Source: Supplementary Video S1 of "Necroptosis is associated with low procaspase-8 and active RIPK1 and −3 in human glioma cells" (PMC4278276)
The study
The authors treat cultured U118 (U-118 MG) human glioblastoma cells with the ether lipid edelfosine (10 µM) and use microscopy, viability assays, flow cytometry and immunoblotting to ask whether and how the cells respond to the drug.

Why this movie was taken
It is taken to be the untreated control for a matching film of edelfosine-treated cells (Video S2). The file number alone does not settle which of the two it is. U118 cells, without drug, were grown in complete DMEM with 10% heat-inactivated serum and filmed at 37°C in humidified air with 5% CO2. It is a single-panel, greyscale phase-contrast film with a 10x magnification; there is no fluorescent marker or stain. One frame was taken every 10 min for 9 h (55 frames), and the clock at lower right reads from 00:00 to 09:00 (hours:minutes). No scale bar is given.

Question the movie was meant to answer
How do the shape, number and position of U118 cells behave over 9 h of culture and imaging without drug, as a baseline for comparison with treated cells?

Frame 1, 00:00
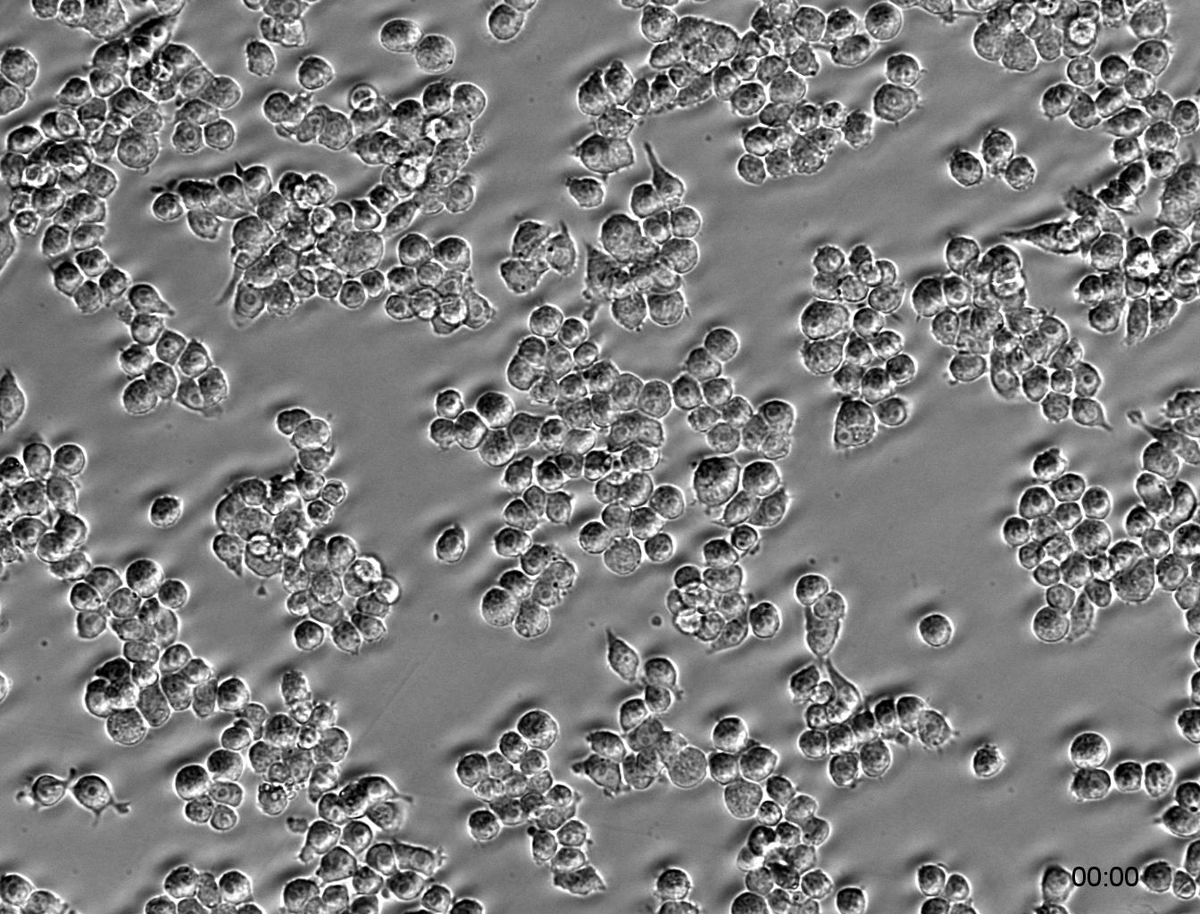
U118 cells are human glioblastoma cells that grow attached to the dish. An adherent glioma cell normally grips the substrate through integrin adhesions and pushes out actin-driven protrusions, while actomyosin tension and contacts with neighbours pull it back toward a compact shape. It rounds up when it divides, loosens its grip or dies. Edelfosine, an ether lipid that inserts into membranes, can trigger death in other tumour cells. This film, probably the drug-free arm, asks how much the cells' shape, number and position change over 9 h by themselves.

At the start, the cells hold to one another more than they spread on the dish. Most are compact and rounded, packed into clumps and short chains with bare substrate between them. A minority are polarised, with tapered bodies or thin processes reaching onto open substrate, so some adhesion and protrusion is in place. Cultured U118 cells are usually more elongated, so this population may have been plated recently or be weakly attached; one frame cannot decide. Rounding this widespread is unlikely to be mitosis alone. Most cells keep smooth, intact outlines, but a few strongly refractile, irregular bodies within clumps may be dying cells or cells lying on top of others. A few cells are much larger than their neighbours, possibly polyploid.

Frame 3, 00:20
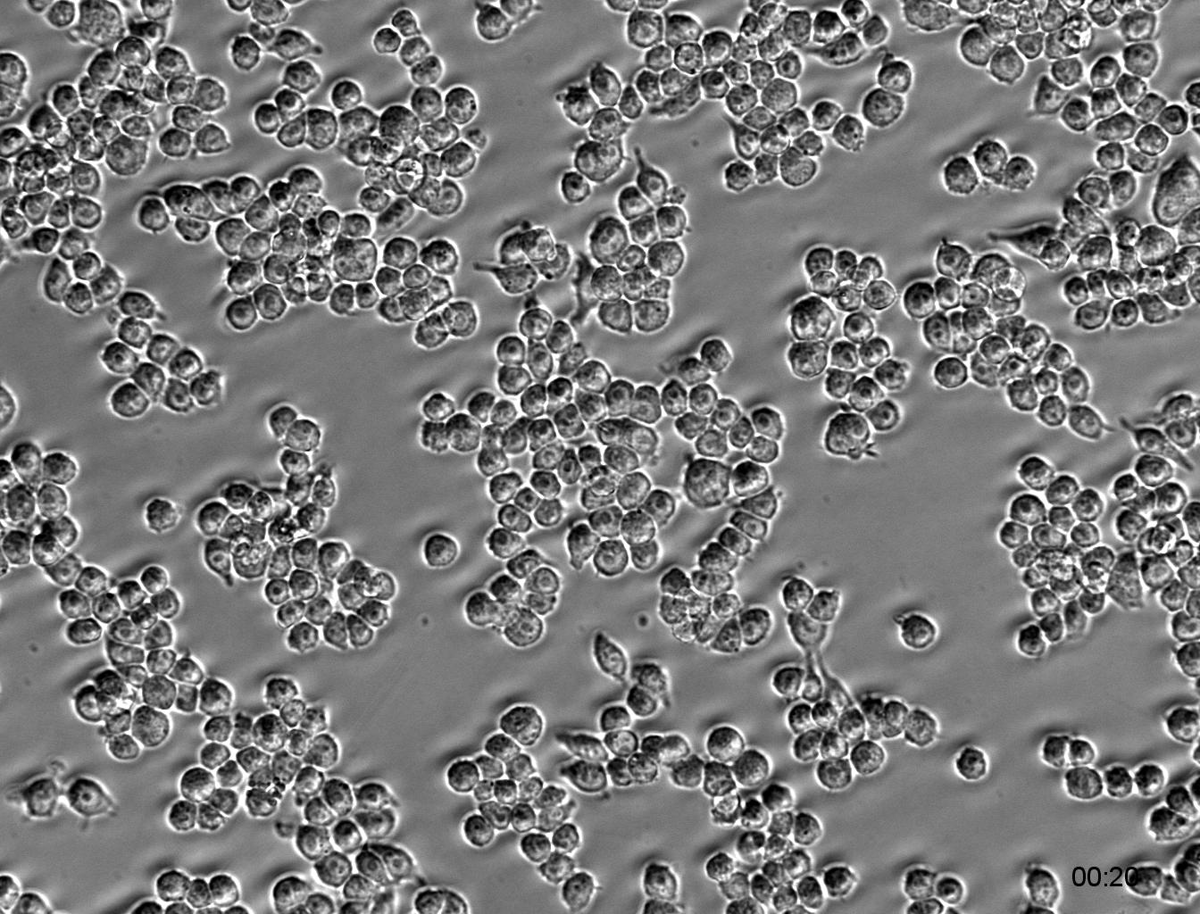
The population is proliferating as well as rearranging. Near the top edge, a separate pair of large round cells becomes three and then four smaller cells. Low on the right, a large round cell gives way to two smaller cells beside its old neighbour. These are best read as cytokinesis, in which an actomyosin ring pinches a rounded mitotic cell in two, although chromosomes cannot be followed here. So mitosis accounts for some of the large round cells, but not for rounding across the whole field.

Adhesion is weak but actively remodelled: one isolated tapered cell rounds up, while others extend or withdraw short processes within 10 min, fast enough for actin turnover. Below the largest central cell, neighbours shuffle into a single-file chain, keeping contact as they move.

Several refractile bodies give way to ordinary-looking cells in flatter clumps. Many were therefore probably overlying cells settling into the layer rather than dying cells, though focus may contribute.

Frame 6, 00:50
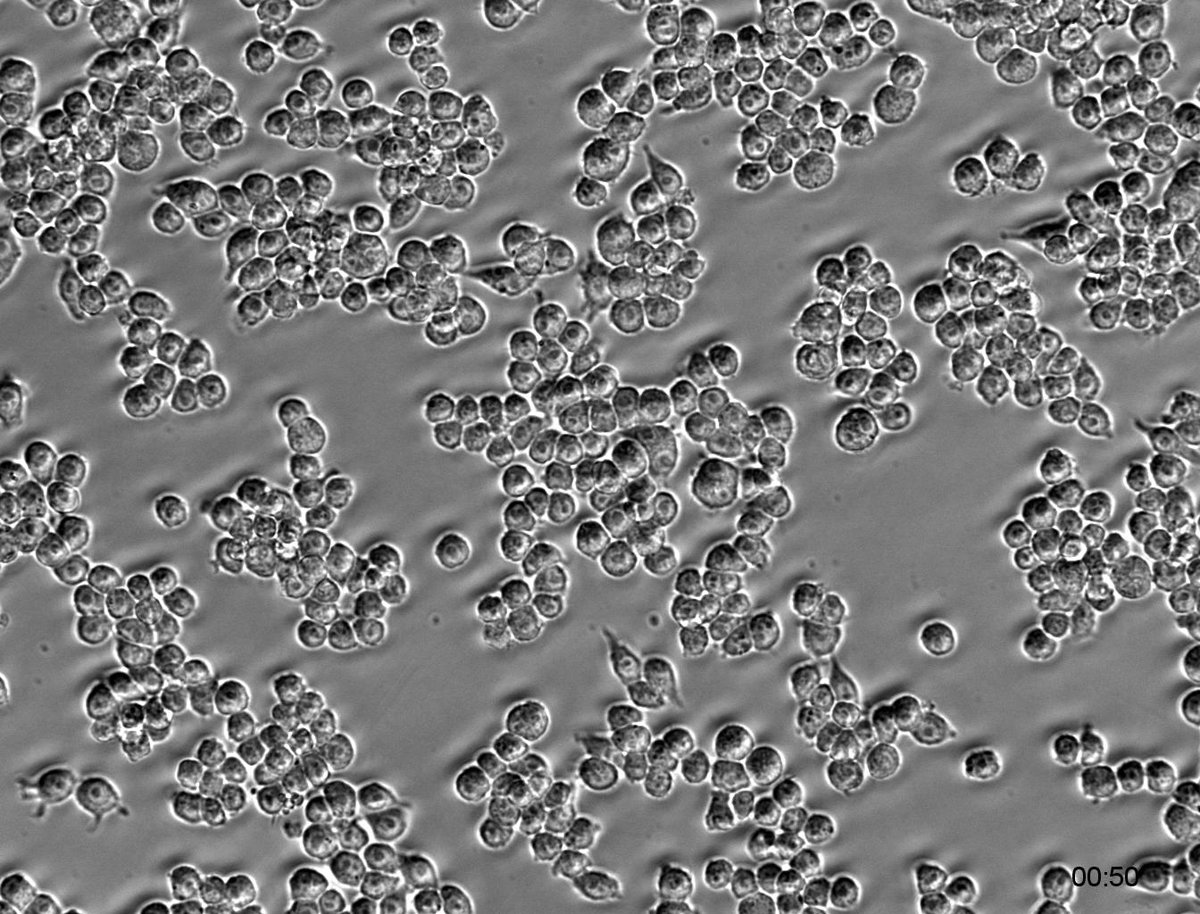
The cells keep testing and renewing their contacts without a general move toward spreading. Between two clumps low in the field, long thin processes link cells at 00:20. By 00:40 they have shortened and the bodies lie closer, leaving one tapered cell whose tip points up at its rounder neighbour. Actomyosin shortening of an anchored process could do this, although detachment of one end is also possible. Nearby, a spindle-shaped cell sharpens its leading process while its partner extends one the opposite way. Left of centre, another tapered cell reaches the adjacent clump.

Spreading and rounding run side by side: beside the largest central cell, one cell flattens until its nucleus shows clearly, while a large cell to the right withdraws its processes and becomes smooth and round, either entering mitosis or loosening its grip.

Isolated round cells hardly move beyond the shift shared by the whole field, probably stage drift. I see no unambiguous new division or death.

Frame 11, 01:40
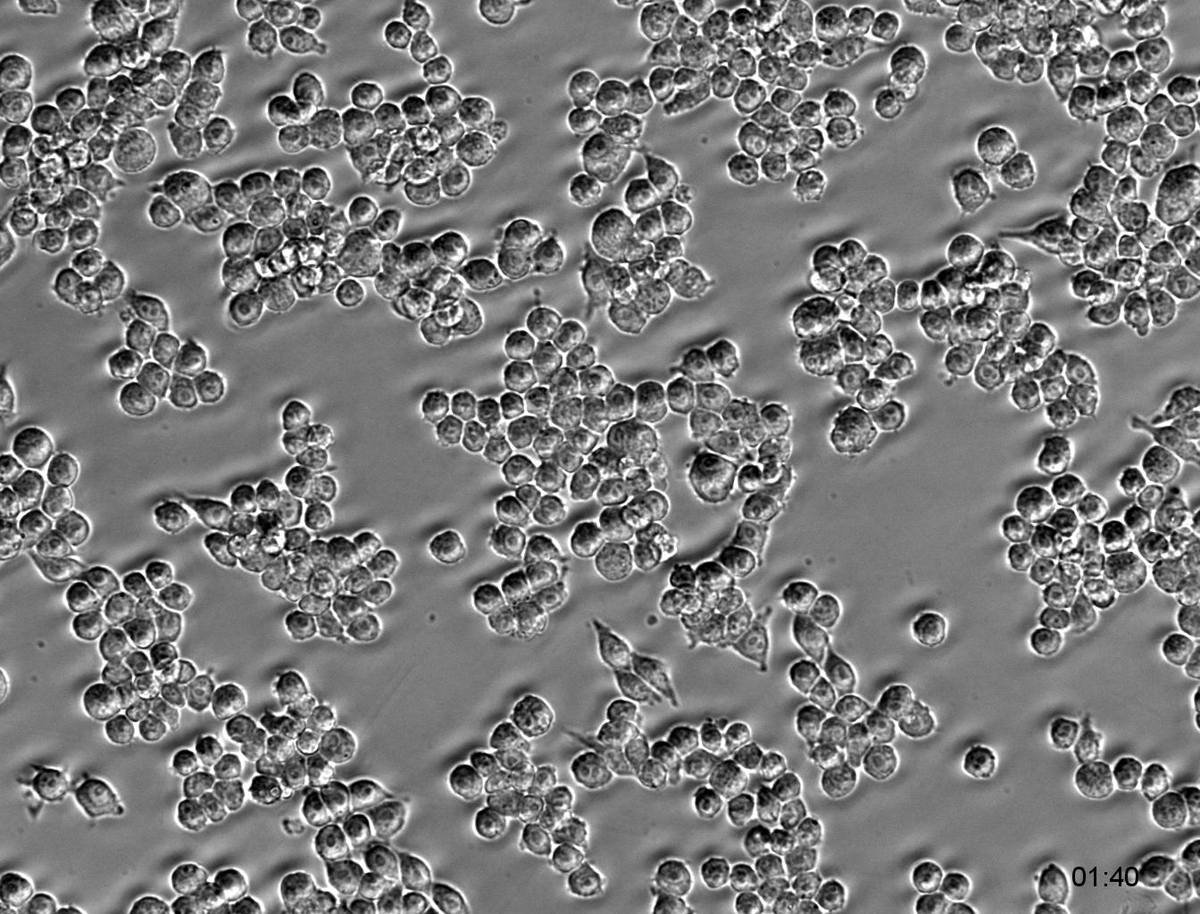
The cells are still mostly rounded, and division now helps join clumps. To the right of centre, the large round cell at the left edge of one clump is whole at 01:30; at 01:40 two smaller cells lie in a row in its place and span the gap to the neighbouring clump. Cytokinesis along that axis explains this best, so the bridge is built by daughter cells rather than by crawling. Below centre, one of two large round cells in a clump gives way to two smaller ones between 01:20 and 01:30, while its neighbour stays whole. The abrupt completion is consistent with cytokinesis. Another large cell, below left of the central clump, turns lobed and granular from 01:30, probably dividing with blebs.

In the upper left, the tapered cell spanning two clumps shortens into a rounder link between them, probably through actomyosin contraction. A tapered cell left of centre extends its process to a lone round neighbour, and another spreads into a thin triangle at a clump edge, with its nucleus visible. Spreading thus remains local and reversible.

A cell on the central clump's lower right flank brightens by 01:30, then looks granular and irregular. Blebbing or early death is possible, but so are mitosis and overlap. Isolated round cells stay intact and nearly stationary.

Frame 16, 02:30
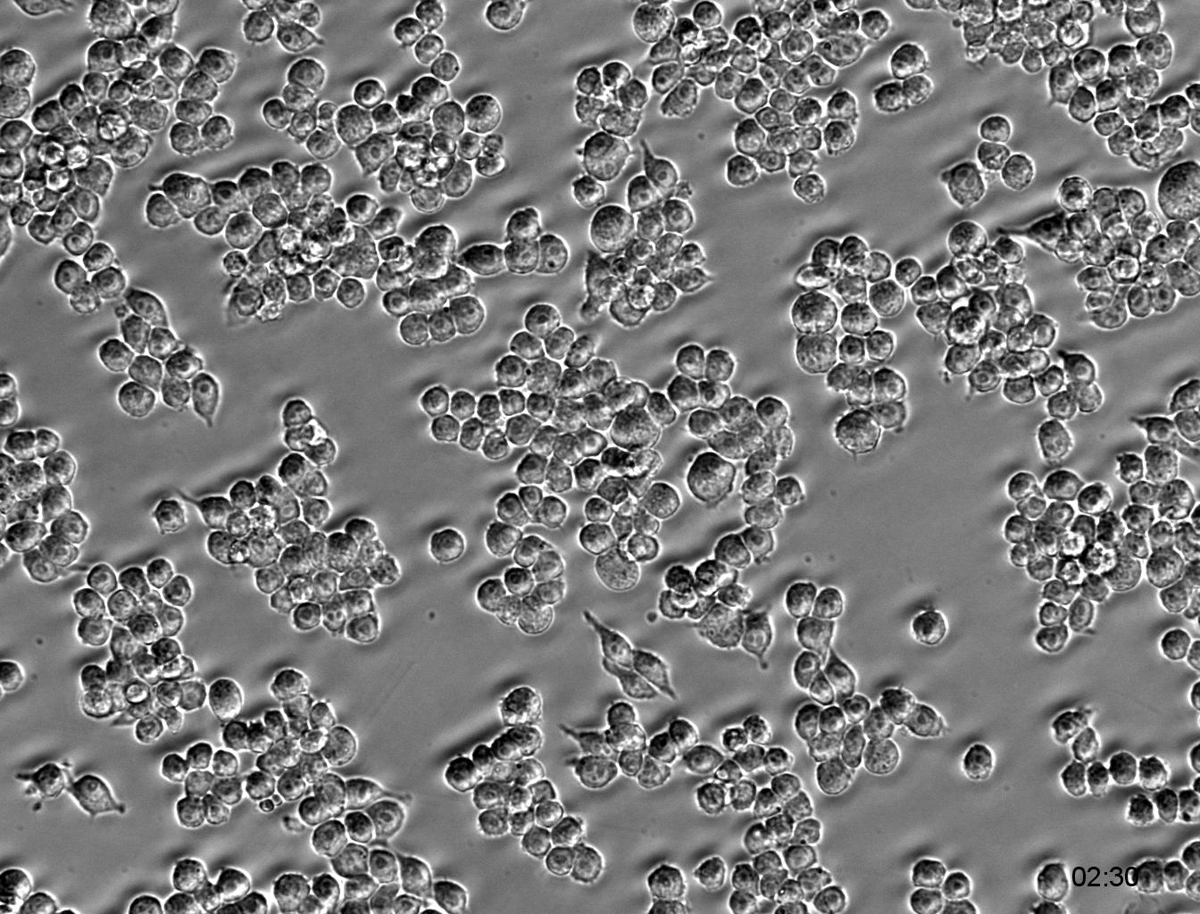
The culture keeps proliferating, and one division is now unusually clear. In the isolated trio at upper right, the largest cell stays round from 01:40 to 02:20, then two cells about half its apparent area occupy its place at 02:30. A rounded mitotic cell completing cytokinesis within 10 min explains this best, although its chromosomes are not visible.

Its pointed neighbour extends a process that reaches toward the round cell at the top of the clump below by 02:20, then retracts it by 02:30. This failed link suggests that new contacts are probed quickly and not always stabilised, probably through actin extension followed by actomyosin retraction. The cells bridging the two clumps at right do stay connected. In the upper left, the linking cell that had rounded tapers again, so that shape change was reversible.

Refractile bodies in clump centres keep appearing and fading, which favours overlap over death. I see no clear death, and isolated round cells stay intact.

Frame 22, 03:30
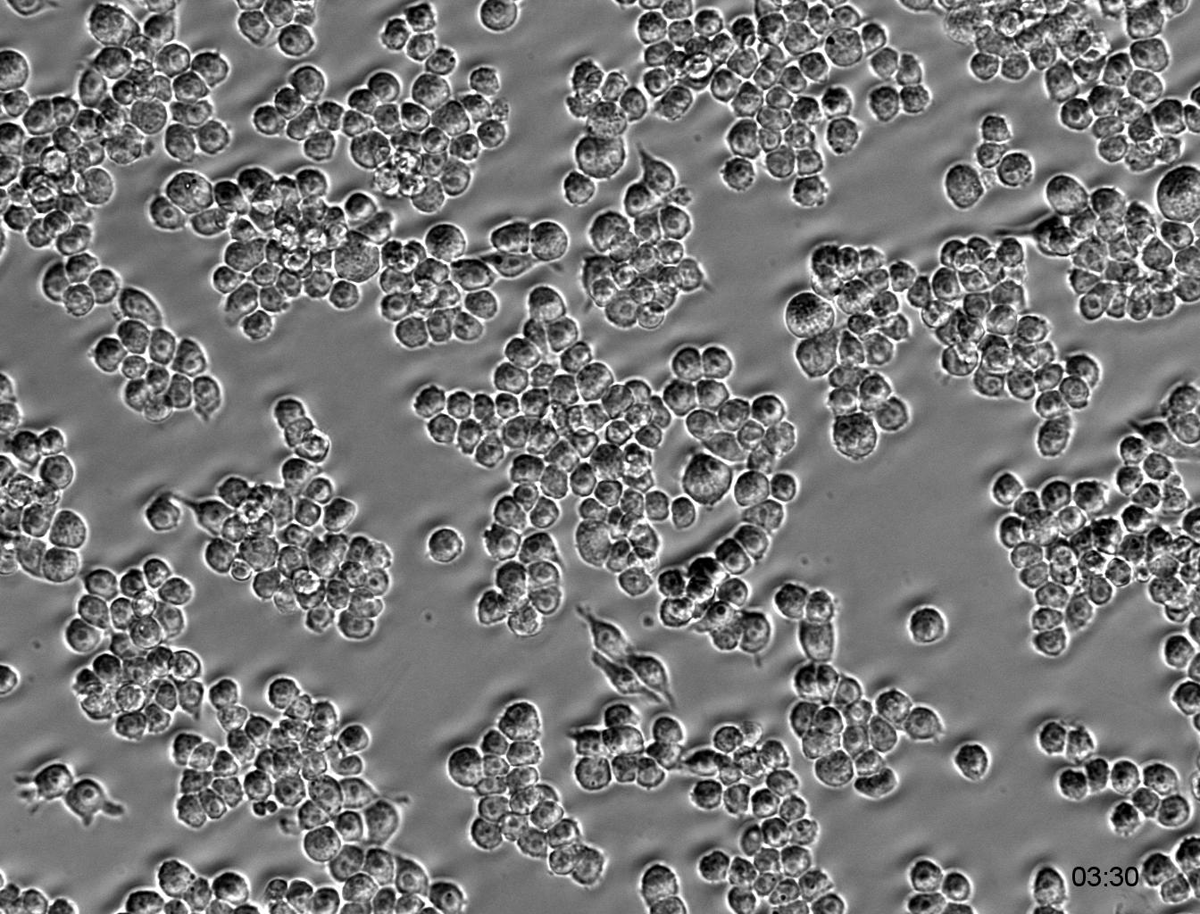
The cells are keeping their contacts while withdrawing some of their protrusions, and division continues. The large round cell at the top of the clump below the upper-right group gives way to two smaller cells by 02:40, best explained by cytokinesis. The pointed cell above it, whose link failed, stretches toward that clump again at 02:40, draws back by 02:50 and ends the hour smooth and round. At lower left, two tapered cells draw together into a touching pair with only short processes, probably as actomyosin pulls in the bodies while the tips hold.

Some protrusions are more durable. The linking cell in the upper left stays tapered, now lying beneath its neighbours, and the cell to the right keeps its long process toward the adjacent clump. The central spindle-shaped cells also stay extended, so stable adhesion is possible here but limited to a minority.

A large cell on the left edge of the right-hand clumps becomes rounder and more prominent. It may be entering mitosis or loosening its grip. Refractile bodies keep recurring in the same crowded clump centres, which suggests persistent stacking, though a few dying cells could be hidden there.

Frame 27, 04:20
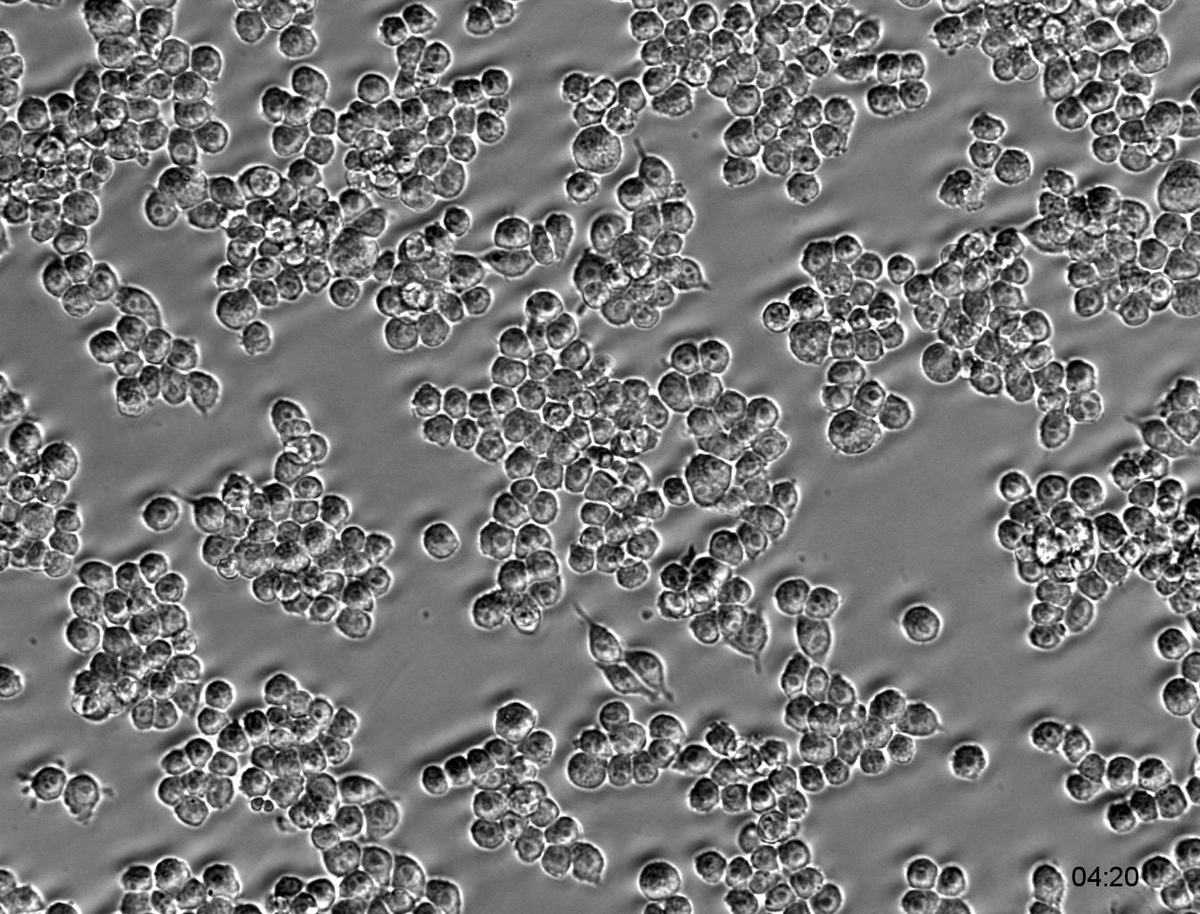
The culture keeps dividing, and several of the new shapes come from division. The prominent round cell on the left edge of the right-hand clumps gives way to smaller cells at 03:40, which favours mitosis over loosened grip for its earlier rounding. In the upper-right trio, the largest cell develops a waist at 04:00 and is two bodies by 04:10, so this is cytokinesis; at 04:20 the pair looks granular and irregular, probably through blebbing, though early death of a daughter cannot be excluded. A lone large round cell at the top edge also becomes two smaller touching cells by 04:00.

In the upper left, the large round cell at the end of the linking group gives way to smaller cells at 03:40, and these form a diagonal bridge to a cell above. They pull back by 03:50, so the new contact probably adheres too weakly to resist actomyosin tension. The big round cell beside this group also becomes two at 03:40. The long process at right, durable until now, shortens as its clump and the neighbouring one come closer together, while the central spindle cells stay spread and the lower-left pair rounds further. Clear death is still absent.

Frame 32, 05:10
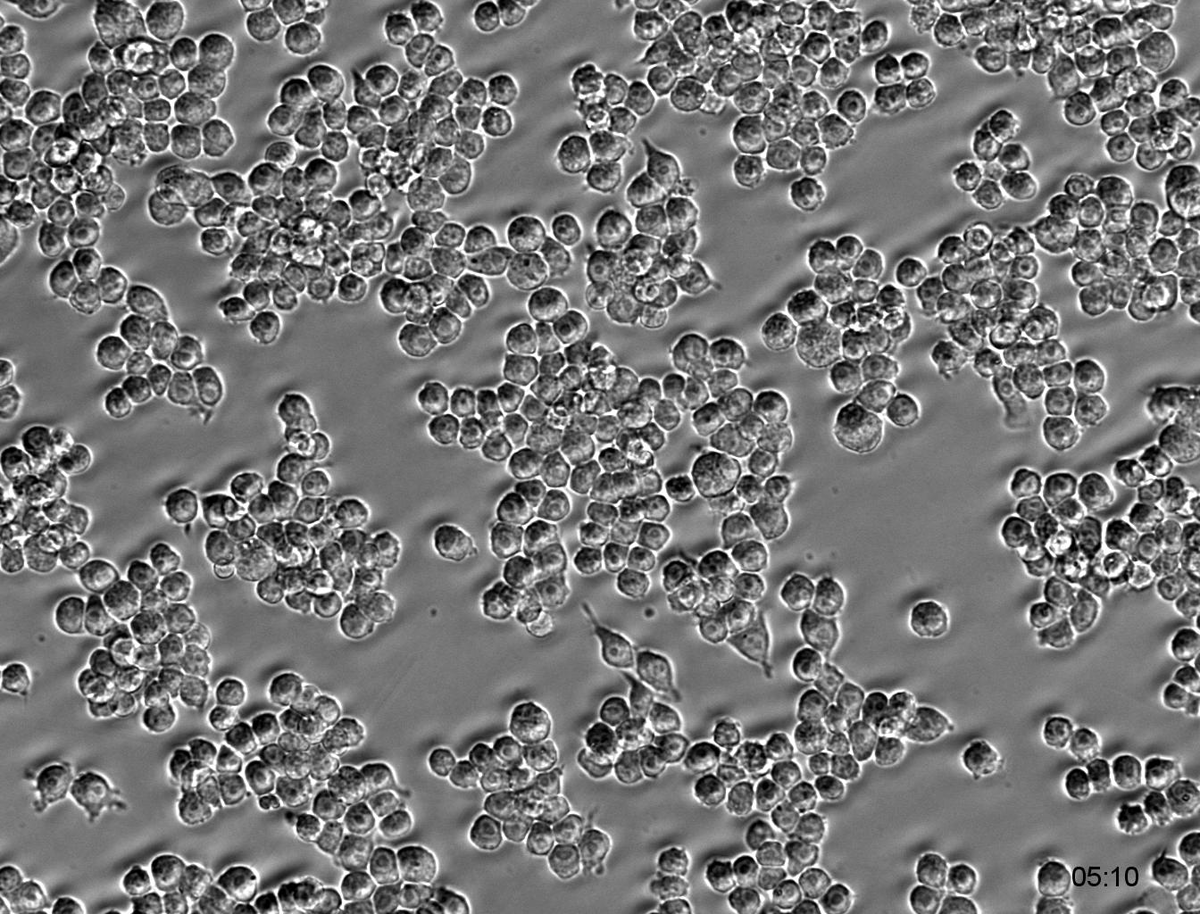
The culture is proliferating faster than it is losing cells, and the upper-right group shows this clearly. Its granular, irregular pair settles by 04:40 into two separate cells that then stay intact. This fits blebbing around cytokinesis, when the cortex contracts strongly, and weakens the early-death reading. The large round cell beside them stays whole until 05:00, then two smaller cells occupy its place at 05:10. Large round cells in the upper centre and near the bottom edge also give way to smaller ones at 04:40, probably by division.

Adhesion is still being tested. The gap between the lone cell left of centre and its process-bearing neighbour closes by 04:30, widens by 05:00 and narrows again by 05:10, so the process may tug on the cell but does not reel it in steadily. A broad, flat protrusion newly extends from the right-hand clumps onto bare substrate. The lower-left pair and the central lone cell put out short processes, so round cells retain working actin. I see no clear death.

